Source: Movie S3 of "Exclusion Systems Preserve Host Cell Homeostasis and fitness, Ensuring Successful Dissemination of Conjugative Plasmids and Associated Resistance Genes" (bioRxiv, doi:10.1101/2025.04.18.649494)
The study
The authors delete the exclusion genes traS and traT from the conjugative F plasmid of Escherichia coli K12 MG1655. These genes normally make a plasmid-carrying cell a poor recipient for the same plasmid. They use live-cell microscopy to study plasmid dynamics and host cell physiology without them.

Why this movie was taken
It follows a mix of two strains, both carrying F plasmid without traS and traT (FΔtraST). In one, the plasmid is labelled with sfGFP-ParB bound to parS P1 (green); in the other, with mCherry-ParB bound to parS PMT1 (red). A focus marks double-stranded plasmid DNA; diffuse colour is not a plasmid focus. One panel, fluorescence apparently overlaid on phase contrast. Live-cell time lapses were made in a microfluidic chamber at 37°C in M9-CASA medium. Printed clock 0 to 165 min, 34 frames, so about 5 min apart. Scale bar 1 µm. Unsure: whether every cell makes both ParB proteins, and the mixing ratio here.

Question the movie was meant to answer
Which colours of plasmid focus does each cell contain, and does this change over time?

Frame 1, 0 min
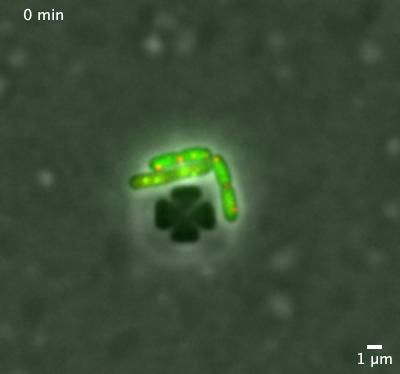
The F plasmid is a low-copy conjugative plasmid. Its host extends F pili, forms a mating junction with a neighbour and passes a single strand, which the recipient makes double-stranded. Normally TraT in the outer membrane hinders stable mating junctions, and TraS in the inner membrane blocks DNA entry, so F carriers rarely receive F again. Here both are missing, so touching carriers should be able to exchange plasmids. ParB gathers on its own parS, so a new focus of the other type would report an acquired plasmid that has become double-stranded.

Three rods about 4–6 µm long lie in contact. The upper and right-hand cells carry discrete mCherry-ParB foci near the poles and midcell, while their sfGFP-ParB is mostly diffuse. They are therefore probably parS PMT1 plasmid hosts that also make sfGFP-ParB with little or no parS P1 to bind. The lower cell has several sfGFP-ParB foci over a dimmer, mixed background, as expected for a parS P1 host. One spot in the upper cell's right half is ambiguous: it could contain both markers, or mCherry over diffuse sfGFP. The right-hand cell narrows at its middle, so it is probably dividing. One frame cannot show whether any transfer has already occurred.

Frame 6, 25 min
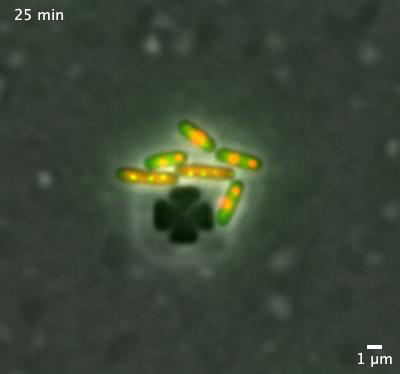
All three founders finish dividing and both host types pass their plasmids to both daughters, but no clear transfer is visible. The right-hand cell has split by 5 min, and the upper and lower cells have separated by 10 min. The resulting six cells pivot apart, with some contacts persisting. Each daughter of the upper and right-hand cells keeps mCherry-ParB foci, and each lower daughter keeps a row of sfGFP-ParB foci. This fits active segregation by F's own Sop system, known from other work.

mCherry-ParB rises relative to sfGFP-ParB in every cell over 25 min. In the lower daughters the added mCherry stays mostly diffuse, so they probably make this ParB but lack parS PMT1 to gather it. In the other four it collects into larger, brighter foci, probably more ParB per plasmid or clustered copies. Such a shared, gradual shift argues against conjugation; mCherry accumulation, sfGFP bleaching or display scaling could explain it. Yellowish foci may be mCherry over diffuse sfGFP, so they do not establish mixed plasmids.

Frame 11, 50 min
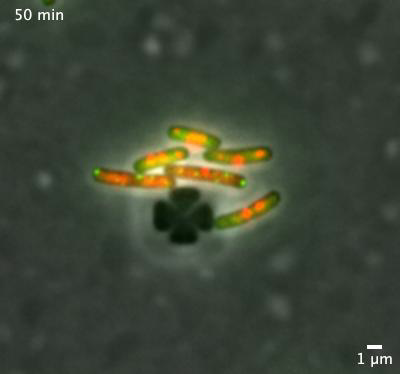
One sfGFP-plasmid host has probably acquired the other F plasmid. In the lower daughter on the right, where mCherry had been diffuse, a discrete mCherry-ParB focus stands out near midcell at 40 min and persists through 50 min, while sfGFP-ParB foci remain along the cell and a bright one sits at its far pole from 45 min. This cell had touched mCherry-plasmid hosts beforehand, so conjugation is plausible: a strand entered, became double-stranded parS PMT1 DNA and gathered the ParB already present. ParB aggregation remains possible until the focus duplicates or is inherited.

The other lower daughter also shows patchier mCherry by 50 min, but without an equally distinct focus. It is deeply constricted at midcell, so its own division is under way. None of the four mCherry-plasmid hosts shows a clear new sfGFP focus, so reciprocal transfer is not established. All six cells elongate without clearly separating, so gaining the focus has not visibly stopped that cell's growth. Diffuse sfGFP keeps fading in all of them.

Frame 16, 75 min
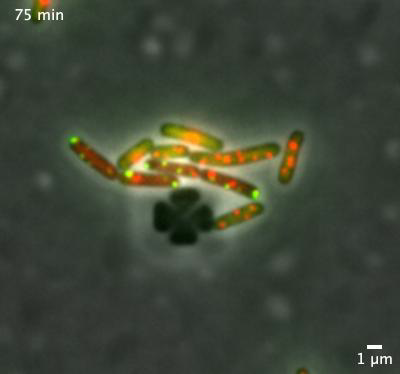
The case for a real plasmid transfer gets stronger. In the right-hand parS P1 host, the single mCherry-ParB focus at midcell is already two foci by 55–60 min, about 15 min after it appeared, and spreads to at least three by 70–75 min. In F transconjugants studied elsewhere, the first duplication follows focus formation by about 10 ± 5 min (PMC9849209), so replication of the newcomer fits, although a second transfer could add foci too. As the cell constricts, both halves hold mCherry-ParB alongside sfGFP-ParB foci.

Its sister has divided, and the daughter still touching an mCherry-plasmid host shows a distinct mCherry-ParB focus by 75 min, beside an sfGFP focus. That may be a second acquisition. The outer daughter keeps its sfGFP foci with mostly diffuse mCherry, so the sisters now probably differ in plasmid content.

Two of the mCherry-plasmid hosts divide, one by 60 min and one by about 75 min. Broad mCherry clusters resolve into more numerous, smaller foci in several hosts, probably as copies replicate and separate. None shows a convincing sfGFP focus, so visible transfer remains one-way. The bright polar sfGFP foci could be clustered plasmids or ParB aggregates.

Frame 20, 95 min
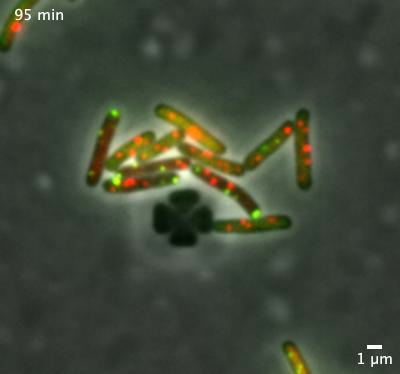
Plasmid transfer now probably runs in both directions. The long mCherry-plasmid host divides by 90 min, and its outer daughter shows discrete sfGFP-ParB foci near midcell while keeping its own mCherry-ParB foci. Faint spots were already there at 85 min, so entry probably preceded division, when the mother still lay against a parS P1 host. Diffuse sfGFP keeps fading, so weaker foci may simply have become visible. Continued inheritance would test this.

The right-hand parS P1 host separates by 80 min, and both daughters keep foci of both types. This fits two F plasmids replicating and segregating in one lineage, and makes a one-off ParB aggregate unlikely. In the other lineage, the suspected second recipient now has several mCherry-ParB foci, from copying or repeated entry. Its outer sister still has mostly diffuse mCherry despite contact, so touching alone does not guarantee transfer.

Cells carrying both plasmid types keep elongating, with no obvious arrest. The upper mCherry-plasmid host retains one broad cluster plus a smaller focus toward one pole.

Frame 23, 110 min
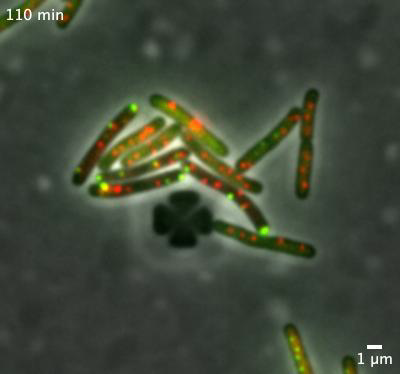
The last parS P1 host without a clear mCherry-ParB focus has now probably acquired the other plasmid. In this outer sister, mCherry is still largely diffuse at 100 min, begins to gather at 105 min, and forms a distinct focus near midcell with a weaker one beside it at 110 min, while its sfGFP foci persist. It lay close to both an mCherry-plasmid host and its own dual-plasmid sister, so either could be the donor. The earlier lack of a focus therefore probably reflected a delay rather than resistance. ParB aggregation is possible until the foci are inherited.

All four visible cells descended from the parS P1 founder now carry both focus types. In the reciprocal recipient, sfGFP-ParB foci persist through 110 min beside mCherry-ParB foci, supporting stable acquisition, although they have not yet passed through a division. The mCherry-plasmid host touching its outer pole, a cousin from the same right-hand founder rather than its sister, constricts at midcell with mCherry-ParB foci in both halves and no clear sfGFP focus. The dual-plasmid cells keep elongating, so carrying both has not visibly halted growth.

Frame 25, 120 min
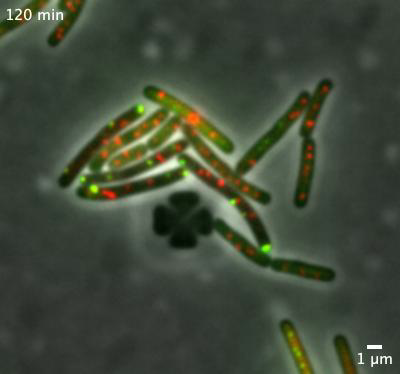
The mCherry-plasmid hosts keep dividing and inheriting their own plasmid, while the cells with both plasmids keep growing without separating. By 120 min three of these hosts have divided or completed a visible septum: the cousin at the reciprocal recipient's outer pole, the host by the pillar, and the inner of the packed hosts. Their daughters keep mCherry-ParB foci but show no clear sfGFP focus. In the pillar-side host, even contact with a dual-plasmid cell's pole has not visibly produced transfer.

Inside two dual-plasmid cells, foci that overlapped at 110 min now lie as separate sfGFP-ParB and mCherry-ParB foci. This suggests that the two plasmids are distinct molecules there, although a few fused copies are not excluded. In another host, a bright mCherry cluster resolves into a row of foci, probably as copies separate.

The dual-plasmid cell near the pillar reaches about 8–9 µm without clear constriction, longer than its neighbours before they split. That may hint at delayed division, but not arrested growth. The reciprocal recipient and its own sister are both still undivided, and the recipient's sfGFP foci persist faintly.

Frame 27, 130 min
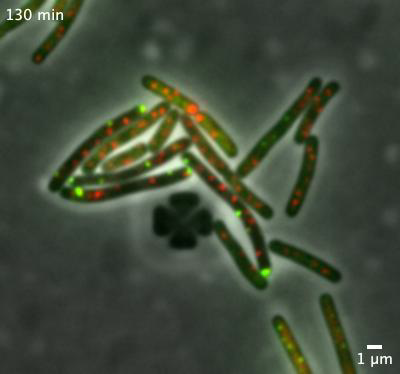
The outer sister that acquired the parS PMT1 plasmid around 110 min is now probably copying it and spreading it along the cell. Its earlier few mCherry-ParB foci and hazy signal become a row of discrete foci by 130 min, while its sfGFP-ParB foci persist. This favours established plasmid over a ParB aggregate, although repeated entry could also add foci.

The four dual-plasmid cells descended from the parS P1 founder keep elongating without separating. The pillar-side one reaches about 10 µm and the others about 8.5–9 µm, which strengthens the hint of delayed division. Incoming single-stranded DNA or the extra plasmid load may hold back septation, but the upper mCherry-plasmid host is also about 8 µm, so length alone does not prove it.

In that host, the broad mCherry cluster has resolved into two adjacent foci by 125 min, probably as copies separate. The reciprocal recipient keeps its sfGFP foci, still undivided. The pillar-side daughters move apart, with no clear sfGFP foci of their own.

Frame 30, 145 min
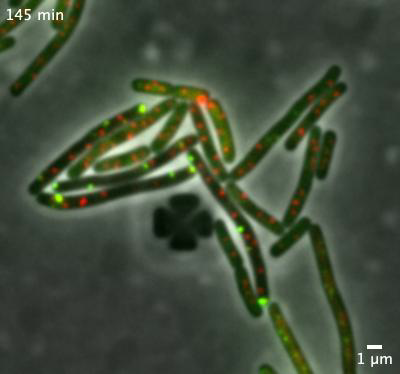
The mCherry-plasmid hosts mostly keep dividing, while the four dual-plasmid cells elongate without separating, so the contrast in septation sharpens. The reciprocal recipient's own sister splits by about 135 min and keeps only mCherry-ParB foci, whereas the recipient stays undivided. The outer pillar-side daughter divides by 145 min, and its sister has begun to constrict. The long upper host bends at its bright cluster and shows two division sites by 145 min. The dual-plasmid cells now reach about 10–11 µm, so mass growth continues while division lags. SOS-type inhibition by incoming single-stranded DNA is one possible cause, but no marker here tests it.

In the outer and pillar-side dual-plasmid cells, mCherry-ParB foci stay spread along the length. In the other two they are few, and long stretches hold none. The sfGFP-ParB foci keep their relative positions and move apart as the cells lengthen, without clearly multiplying. Two identical F replicons should compete for copy control and partition, known from other work, but bleaching could also hide weak foci.

The reciprocal recipient's sfGFP foci become hard to distinguish by 140–145 min. This weakens the earlier case for stable acquisition: plasmid loss and fading are both possible.

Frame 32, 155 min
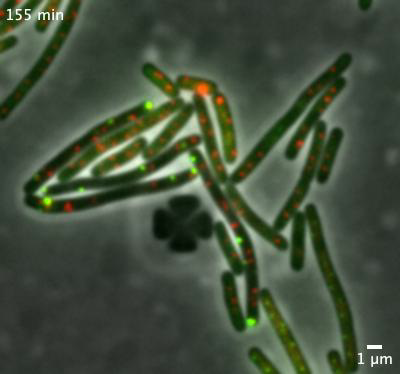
Division of the mCherry-plasmid hosts continues, while the four dual-plasmid cells still only lengthen. The constricted cell beside the pillar splits by 150 min. By 155 min the long upper host is three cells, having divided at both sites, so its earlier length reflected delayed rather than blocked septation. Its large mCherry-ParB cluster has also been split: most stays in the short middle daughter, while a smaller bright focus lies near the new pole of its neighbour. Plasmid copies held in a cluster probably separated, although a divided ParB aggregate would look similar.

The dual-plasmid cells reach about 10–12 µm without clear septa and keep both focus types. Their sfGFP-ParB foci show no convincing sign of multiplication: one of these cells still holds four at 155 min, as at 130 min, only spaced farther apart along a cell about 2.5 µm longer.

The probable reciprocal recipient is also undivided at about 11 µm and shows only a faint sfGFP patch near midcell. Its length fits the dual-plasmid group, but whether it retains the parS P1 plasmid remains unresolved.

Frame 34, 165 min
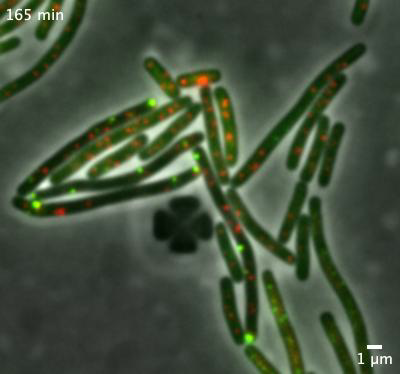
The founder colony ends mixed: most mCherry-plasmid hosts keep dividing, while the four dual-plasmid cells only lengthen, to about 11–14 µm. Three of them keep distinct foci of both types. In the fourth, mCherry-ParB has become faint and lies mainly toward one end, while its four sfGFP-ParB foci remain, so plasmid loss or fading there cannot be told apart. One more mCherry-plasmid host, a cousin of the reciprocal recipient, has split by 160 min. In the host that inherited part of the upper cluster, its bright polar mCherry-ParB focus gives way to a spaced row of foci, which favours clustered plasmids separating over a divided ParB aggregate.

The probable reciprocal recipient reaches about 12–13 µm undivided. A small sfGFP-ParB focus is visible near its midcell at 160 and 165 min, so it probably retains the parS P1 plasmid, perhaps in few copies.

Length is not confined to visibly dual cells. One packed mCherry-plasmid host reaches about 10–11 µm without dividing since about 75 min and shows no clear sfGFP focus, and a neighbouring cell with faint sfGFP foci exceeds 12 µm. Transfer between hosts of the same type would add no new kind of focus, so such cells may also be recipients.

Overall, acquisition without TraS and TraT is clearest in the parS P1 lineage. Its sfGFP foci persist without obvious multiplication, and plasmid incompatibility has not visibly resolved by 165 min.

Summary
F-plasmid hosts transfer DNA through mating junctions. Without TraS and TraT, a cell already carrying F should accept another copy, which becomes visible once it is double-stranded and gathers its matching ParB. At 0 min, two founders carry mCherry-ParB foci and one carries sfGFP-ParB foci. All three divide by 10 min and pass on their own plasmid. From 40 min, a parS P1 daughter shows an mCherry-ParB focus. It is two foci by 55–60 min and at least three by 75 min, and both daughters inherit them by 80 min, as expected for a replicating plasmid. The sister lineage probably follows, with one cell acquiring by 75 min and the last by 110 min. One mCherry-plasmid host probably acquires parS P1 plasmid by 85–95 min, though its foci later become faint. It stays undivided to 12–13 µm, while its own sister divides by 135 min. Most mCherry-plasmid hosts keep dividing to 165 min. The four dual-plasmid cells only lengthen, to about 11–14 µm, with sfGFP-ParB foci that do not clearly multiply.

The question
The movie answers this partly. The founders are mostly single-type at 0 min, although one upper-cell spot is ambiguous. Foci content then changes: all four visible parS P1 descendants carry both types by 110 min. Three clearly still do at 165 min, and in the fourth mCherry-ParB has become faint. Frames at 40–80 min are the strongest evidence, because a new mCherry-ParB focus appears, duplicates within about 15 min and is inherited. Most mCherry-plasmid hosts keep only mCherry-ParB foci. One probably gains sfGFP-ParB foci (85–95 min), which are uncertain at 140–145 min and faintly visible again at 160–165 min. Fading sfGFP could hide other acquisitions, and transfer between hosts of the same type is invisible to this assay. There is no exclusion-proficient control in this movie, so it cannot by itself show that losing TraS and TraT caused the transfer. The study's text reports that dual-labelled cells were rare with wild-type F or with SDS, which removes pili.

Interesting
1. Dual-plasmid cells lengthen without clear septa for about 85–95 min after their last division, while neighbours divide. The paper's companion Movie S2 points to transfer as the cause: FΔtraST cells become filaments, but they stay mostly short rods with SDS, without the relaxase gene *traI* or without the pilin gene *traA*. Incoming single-stranded DNA could act through SOS, which conjugation induces in recipients with some other plasmids (PMC2958807), but no marker here shows SOS. Length does not map neatly onto visible dual foci: an mCherry-only host also reaches 10–11 µm undivided, perhaps after same-type transfer. An SOS reporter, FtsZ imaging and a *sulA* deletion would test this.

2. Resident sfGFP-ParB foci stay constant in number and only move apart as cells lengthen (four in one cell at 130, 155 and 165 min). Incoming mCherry-ParB foci spread along two of the dual cells but become sparse in the other two. Shared copy control and partition may limit both plasmids, or the bright sfGFP foci may be clusters or aggregates. Confidence is moderate for the pattern and low for the mechanism. Swapping the labels, plasmid qPCR and Sop mutants would help.

3. Visible acquisition is lopsided: four of four parS P1 descendants, but probably only one mCherry-plasmid host. Donor abundance, strain differences or weaker detection against diffuse sfGFP could explain this. Confidence is low with three founders. Varying the mixing ratio, swapping labels and scoring many contacts would test it.

